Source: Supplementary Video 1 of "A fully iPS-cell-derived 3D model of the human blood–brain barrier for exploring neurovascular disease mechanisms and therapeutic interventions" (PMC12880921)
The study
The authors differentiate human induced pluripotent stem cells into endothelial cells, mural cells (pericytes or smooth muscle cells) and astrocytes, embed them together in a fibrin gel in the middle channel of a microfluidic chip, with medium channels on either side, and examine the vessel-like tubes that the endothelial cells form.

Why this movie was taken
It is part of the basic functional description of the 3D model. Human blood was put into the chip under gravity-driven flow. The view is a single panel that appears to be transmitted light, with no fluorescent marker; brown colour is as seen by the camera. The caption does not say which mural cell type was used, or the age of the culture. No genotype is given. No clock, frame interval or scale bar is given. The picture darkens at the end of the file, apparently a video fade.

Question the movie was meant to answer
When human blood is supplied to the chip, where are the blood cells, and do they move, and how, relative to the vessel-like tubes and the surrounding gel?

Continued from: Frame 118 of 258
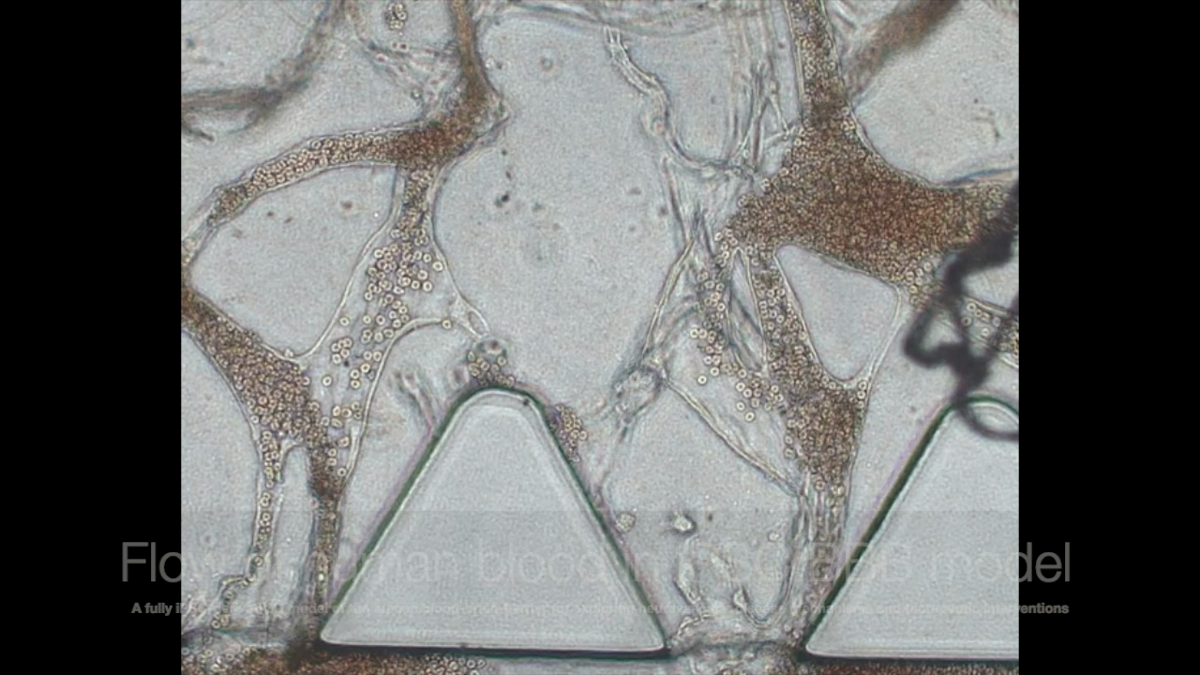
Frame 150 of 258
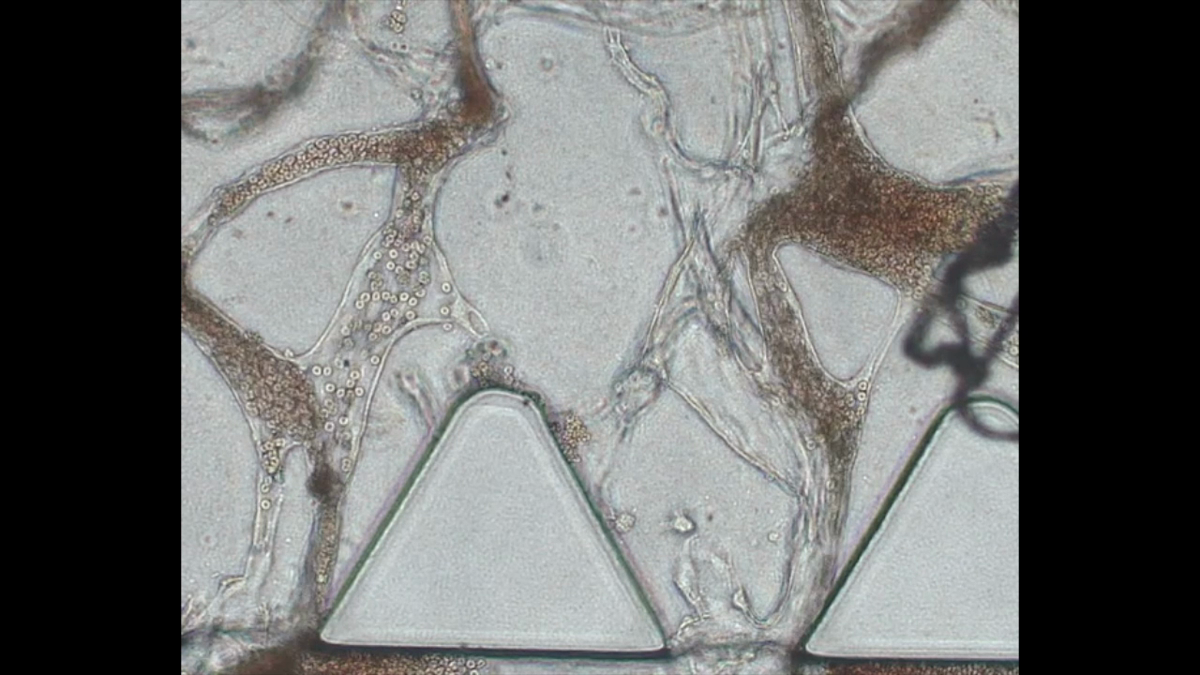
The blood shifts abruptly from creep to fast flow at frame 131, probably because the driving pressure jumped. Red cells smear into streaks along the feeding tube, near side of the junction, descending tube and sparse segment, while the walls stay sharp. As rings reappear, they travel toward the medium channel in every main path. The surge comes 19 frames after the last push, and another acceleration ends the interval, suggesting a rhythmic drive.

The pocket beside the descending tube and the narrow branch toward the channel are flushed almost clear. Rings persist in the corner below the gel island, sheltered from the stream.

Retention fails its clearest test at the tapering tip. Within three frames several red cells sweep past the lower wall line beside the slender cell and reach the post cluster. That cluster loses its upper cells, the second is reshaped, and cells appear along the post between them. With no second wall visible around this path, a gap in the endothelium is likely, though a faint lumen remains possible.

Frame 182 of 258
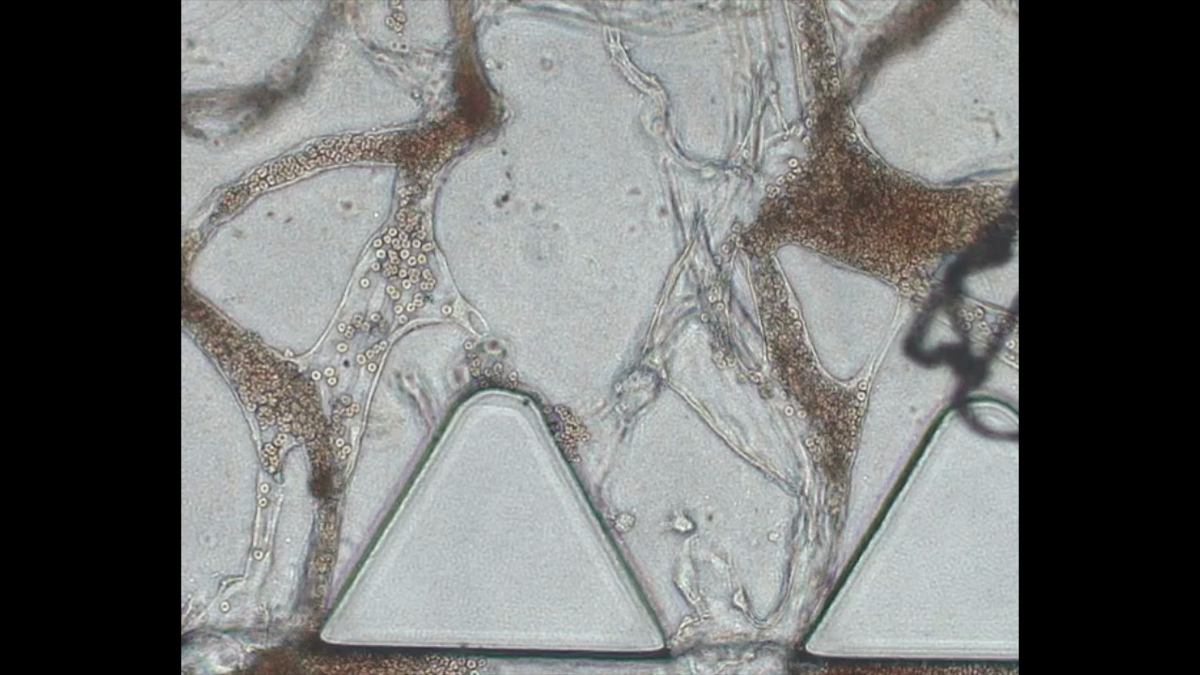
The blood decelerates in steps, with further pushes near frames 151 and 171, and flows toward the medium channel throughout. Pushes about 20 frames apart, felt in every connected path, point to a rhythmic driving pressure that weakens overall. The walls do not pulse with it, so contraction of the vessels is an unlikely source. Streaks give way to rings. In the sparse segment by the other post the upper group moves nearly two cell diameters and the lower one about four, where the lumen narrows. Cells from the neck bunch in the wide part, as expected where velocity drops.

Single cells trickle down the narrow branch, while a small cluster lodges at its mouth. Rings return among the slender strands beside the descending tube, where cells also lay before the surge, so this is a refilled path.

At the tapering tip another red cell passes outside the wall line, hugs the slender cell and joins the post cluster. Cells also bridge the two post clusters. Elsewhere the gel stays clear.

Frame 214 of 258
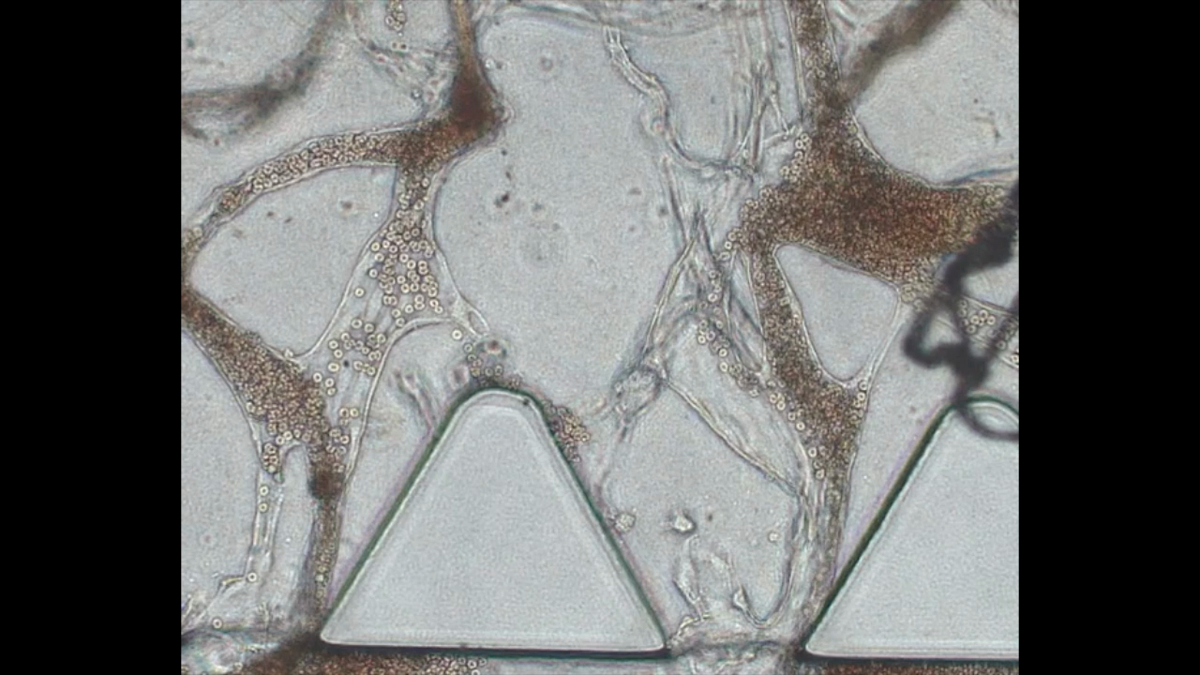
The blood briefly stops and runs backward, then flows toward the medium channel again. Near frames 185–188 red cells retreat in the feeding tube, descending tube, sparse segment, narrow branch and pocket together, by nearly a cell diameter in the fastest paths. Pushes near 190 and 210 carry them on. A reversal shared by so many lumens must come from the driving pressure, and it shows that they are hydraulically connected. Net flow stays channelward, and blood beyond the dark narrowing below the fork also steps forward with the later push.

Among the slender strands, rings grow more numerous and form a curved file from the junction's edge to the descending tube. They reverse and resume with the main stream, which favours a parallel side lumen, although a guided leak remains possible.

At the tapering tip another red cell passes outside the wall line and joins a lengthening file into the first post cluster. More cells lie along the post toward the second. The rest of the gel gains none.

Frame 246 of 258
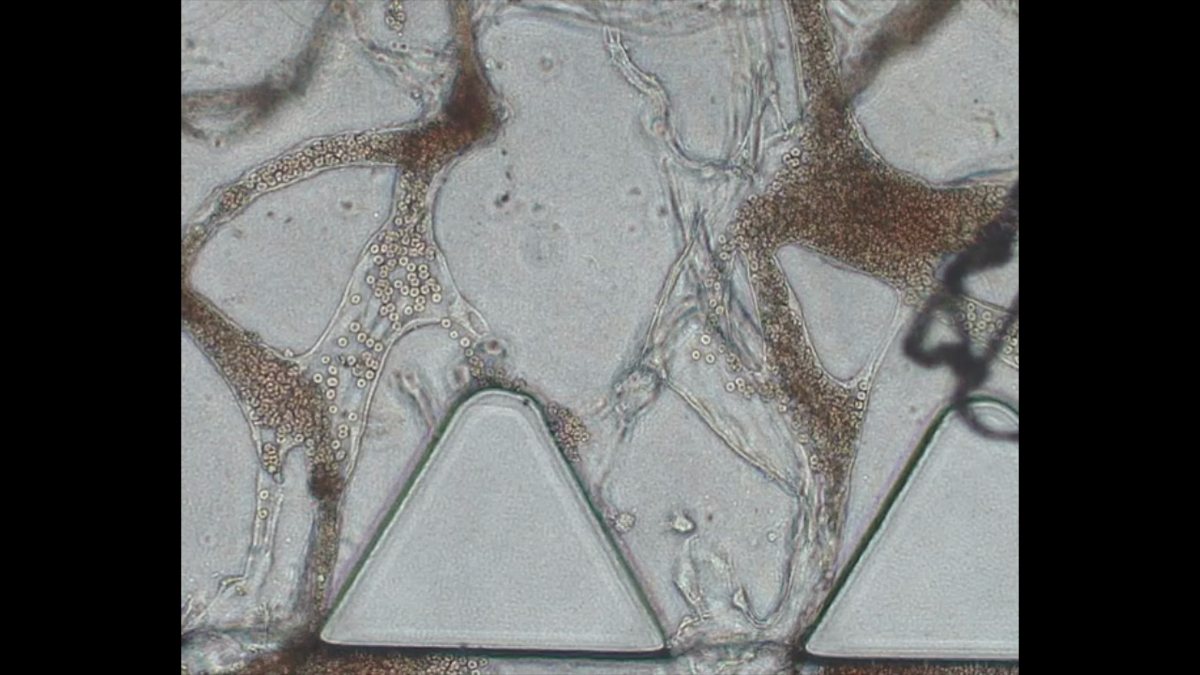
The blood keeps perfusing slowly toward the medium channel, with one clear push near frame 230. It advances about three cell diameters in the feeding tube, one in the lower sparse segment and half in the upper group, so resistance still differs strongly between paths.

Among the slender strands, the curved file separates into a loose group that drifts into the wider pocket and a short row that reaches the edge of the descending tube. Both step forward with the push, which fits one side space fed from the junction and rejoining the tube. At the tube's near wall, loose cells slide toward the channel until denser blood hides them. The far-side branch gains cells too.

At the tapering tip several red cells follow each other past the lower wall line, along the outside of the slender cell, into the first post cluster, making an unbroken file. Cells also gather at the near end of the second cluster. Repeated use of one route without scatter suggests a fixed opening, either a local gap or an unseen lumen. Tube calibres hold steady, and the gel elsewhere gains no cells.

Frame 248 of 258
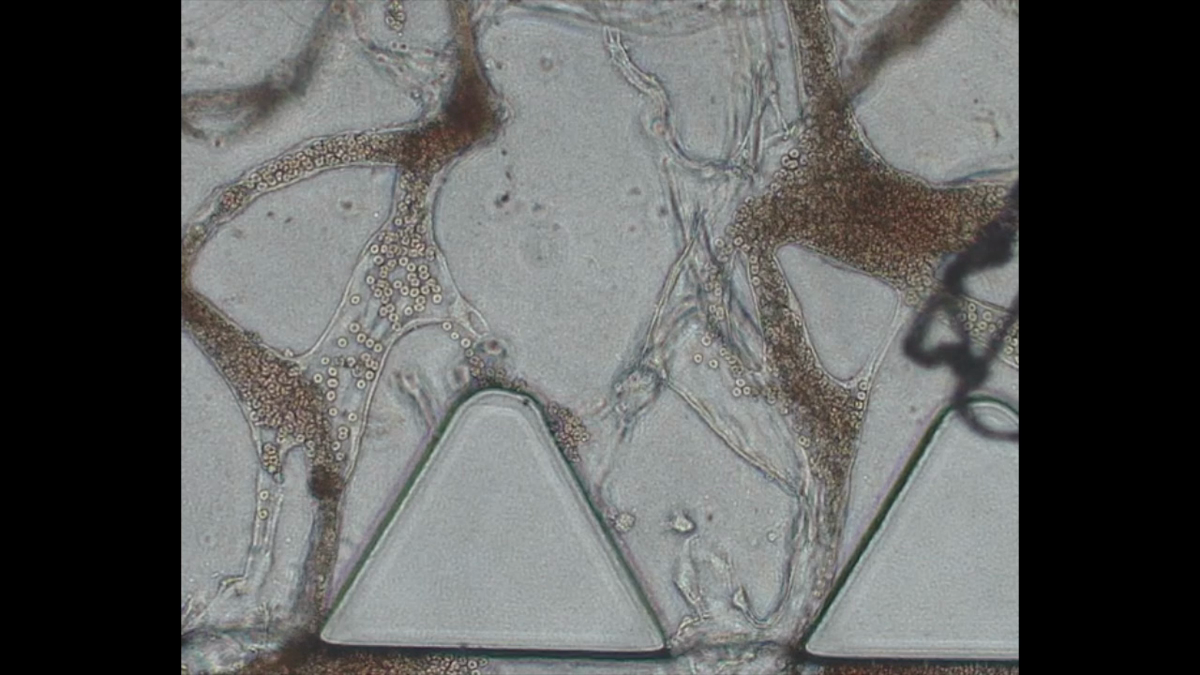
Another push is beginning: blood in the feeding tube, descending tube and side pocket speeds up together toward the medium channel, about doubling its pace within two frames. It comes roughly 20 frames after the last one, in keeping with the rhythm. The feeding tube advances about a quarter of a cell diameter.

Among the slender strands, the loose group and the row at the tube's edge both move toward the tube by up to half a diameter, and rings now partly bridge the gap between them. This favours one continuous space feeding the tube, but does not exclude a local leak.

In the segment by the other post, loose cells move a tenth of a diameter or less and the pair in the narrow branch keeps nearly the same place, so flow there is very slow. The file outside the tapering tip edges on toward the post cluster. The slight overall darkening is the start of the fade, not more haemoglobin.

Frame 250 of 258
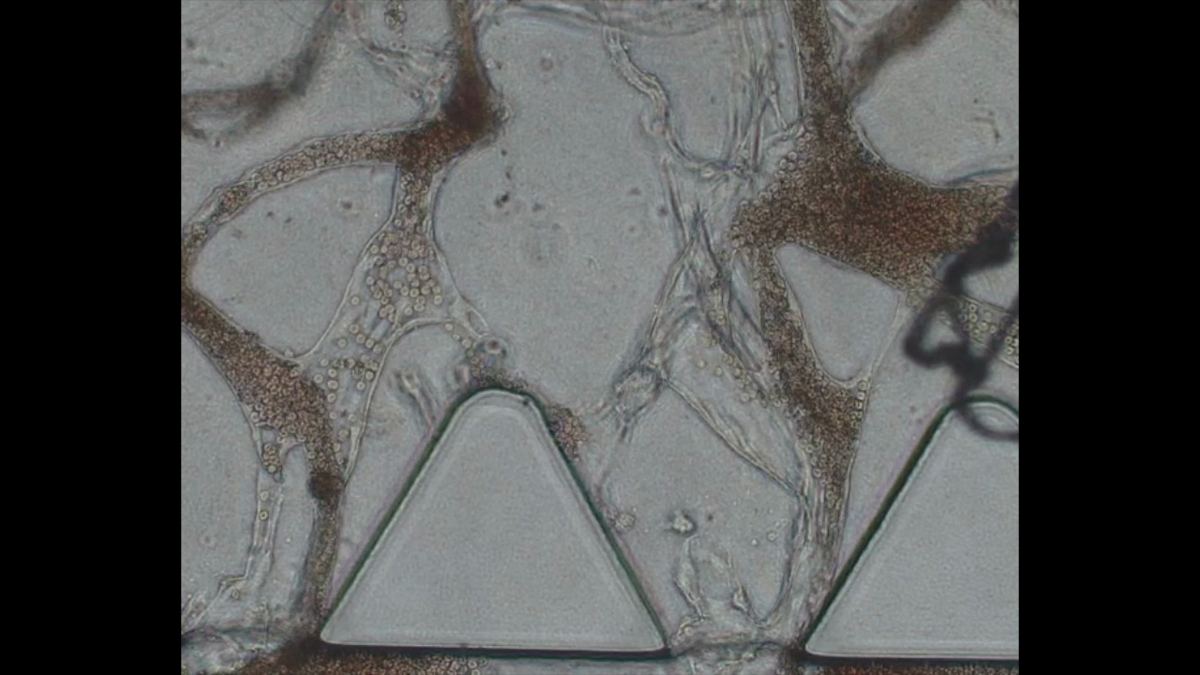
The push reaches its peak, and blood advances toward the medium channel in several paths at once. The feeding tube moves about two-fifths of a cell diameter in two frames, and the loose group among the slender strands moves nearly as far toward the descending tube, its row closing up at the tube's edge. Packed cells in the descending tube move less clearly because they look so alike.

In the segment by the other post, the loose red cells shift only about a tenth of a diameter and keep the same neighbours. The pair in the narrow branch and the small cluster lodged at its mouth barely move, so the pressure drop along these paths is probably small, or the lodged cells obstruct that branch.

The file outside the tapering tip also slides toward the post by about a tenth of a diameter, in step with the push, so it still communicates with the network. The endothelial walls keep their calibre.

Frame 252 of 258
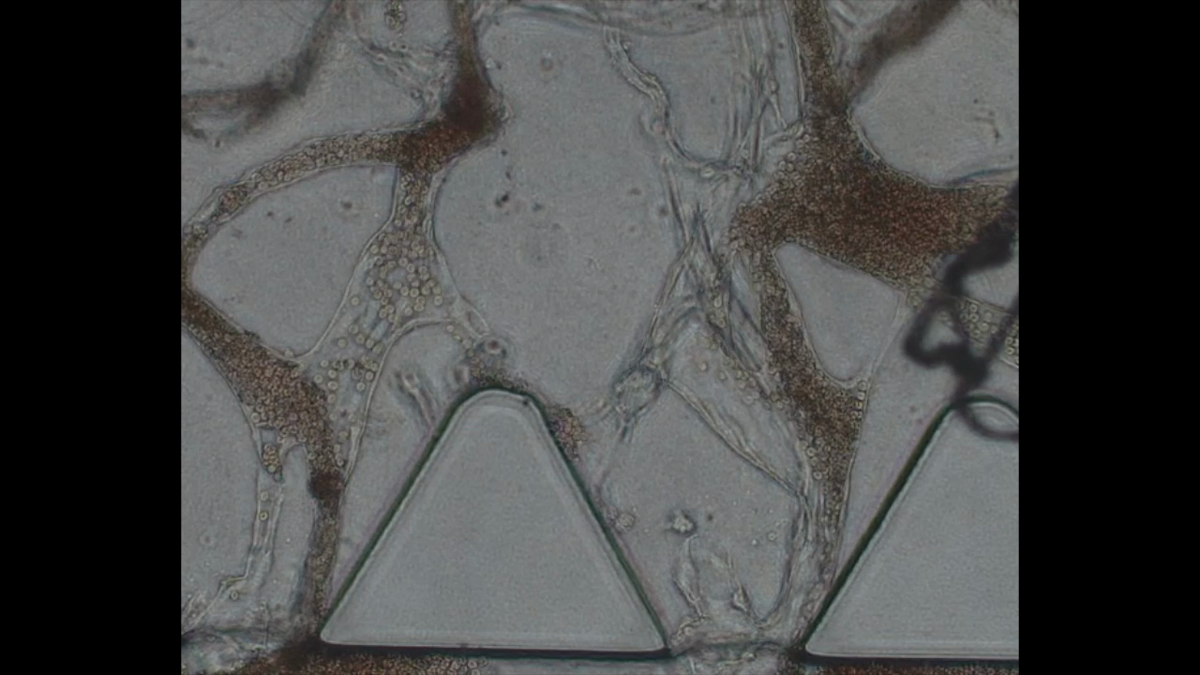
The push dies away, and the blood slows to about half its peak speed while still moving toward the medium channel. The feeding tube advances about a fifth of a cell diameter and the loose cells among the slender strands slightly less. In the segment by the other post the shift is a twentieth of a diameter or less, and the pair in the narrow branch and the cluster at its mouth stay put.

A dense, dark knot of blood remains where the packed tube narrows below the fork, with paler blood beyond it. It could be a partial red-cell plug adding resistance, or a lumen that bends in depth so that more haemoglobin lies in the light path. A complete plug does not fit, because blood beyond it stepped forward with an earlier push. The endothelial walls hold their calibre, and the file outside the tapering tip hardly advances.

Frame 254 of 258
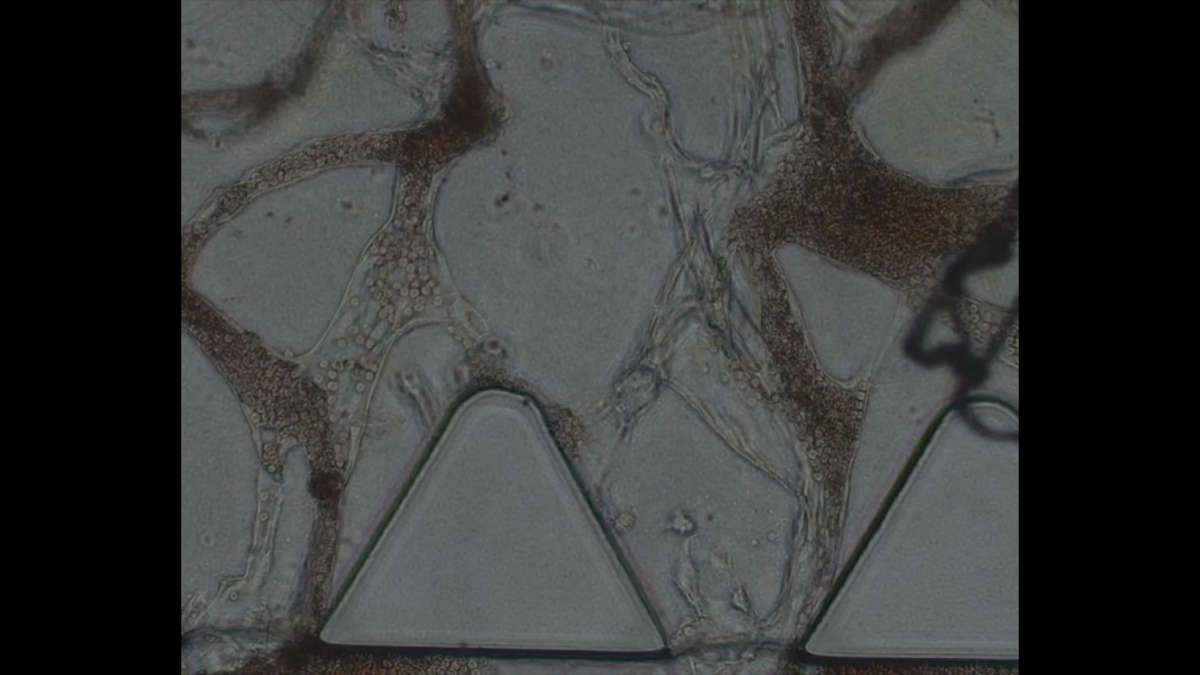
The blood keeps creeping toward the medium channel at its low speed between pushes. The feeding tube advances about a seventh of a cell diameter, and the loose cells among the slender strands about a tenth. Movement in the sparse segment by the other post is too small to matter, with the same neighbours and face-on rings. The pair in the narrow branch holds its spacing, and the cluster at that branch's mouth keeps its shape.

The dense knot below the fork keeps its place and outline, and the lumen beyond it still holds red cells. This short, slow interval does not test how easily blood passes it, so a partial plug and a bend in depth both remain possible. The endothelial walls keep their calibre, and the file outside the tapering tip shows no clear advance.

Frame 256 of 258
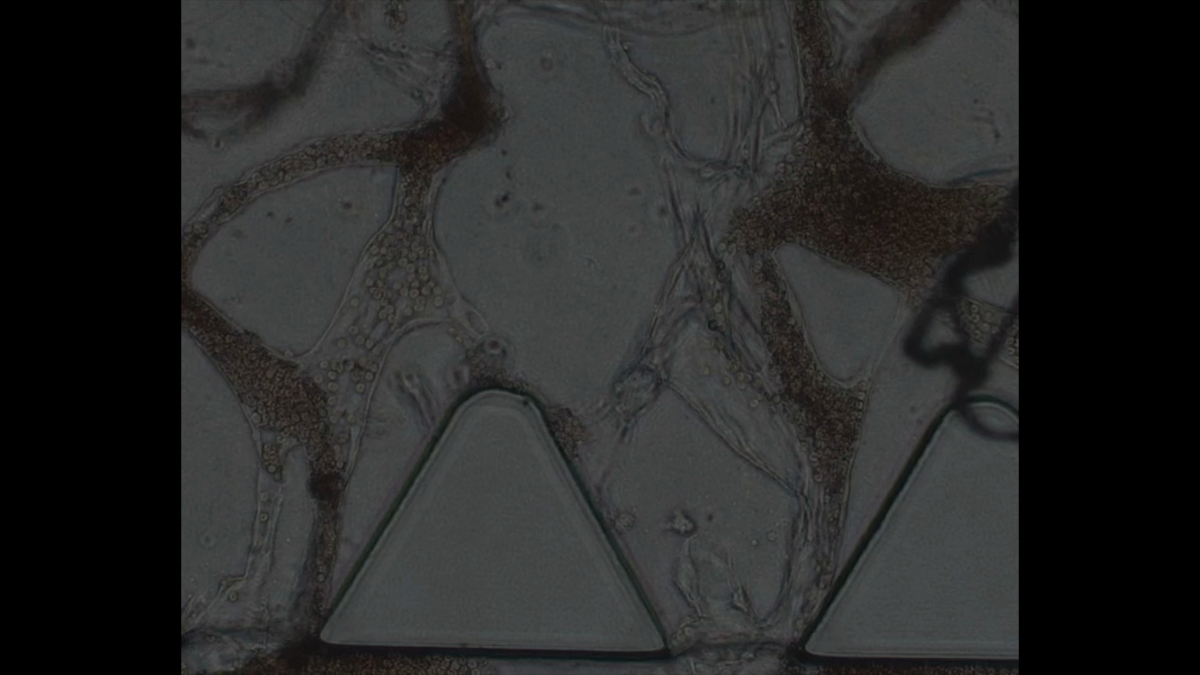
The blood continues its slow creep toward the medium channel, so flow persists into the fade. The feeding tube advances about a seventh of a cell diameter, and the loose cells among the slender strands slightly less. In the segment by the other post, the loose red cells keep their neighbours with almost no shift, and the pair in the narrow branch and the cluster at its mouth hold their places. These side paths carry very little flow.

Blood beyond the dense knot may still be edging forward, though the deepening fade makes this weak evidence. The knot itself stays put. The endothelial walls keep their calibre. Creep this slow adds little on retention: most of the network held its red cells during the earlier surge, but the wall line at the tapering tip did not confine them.

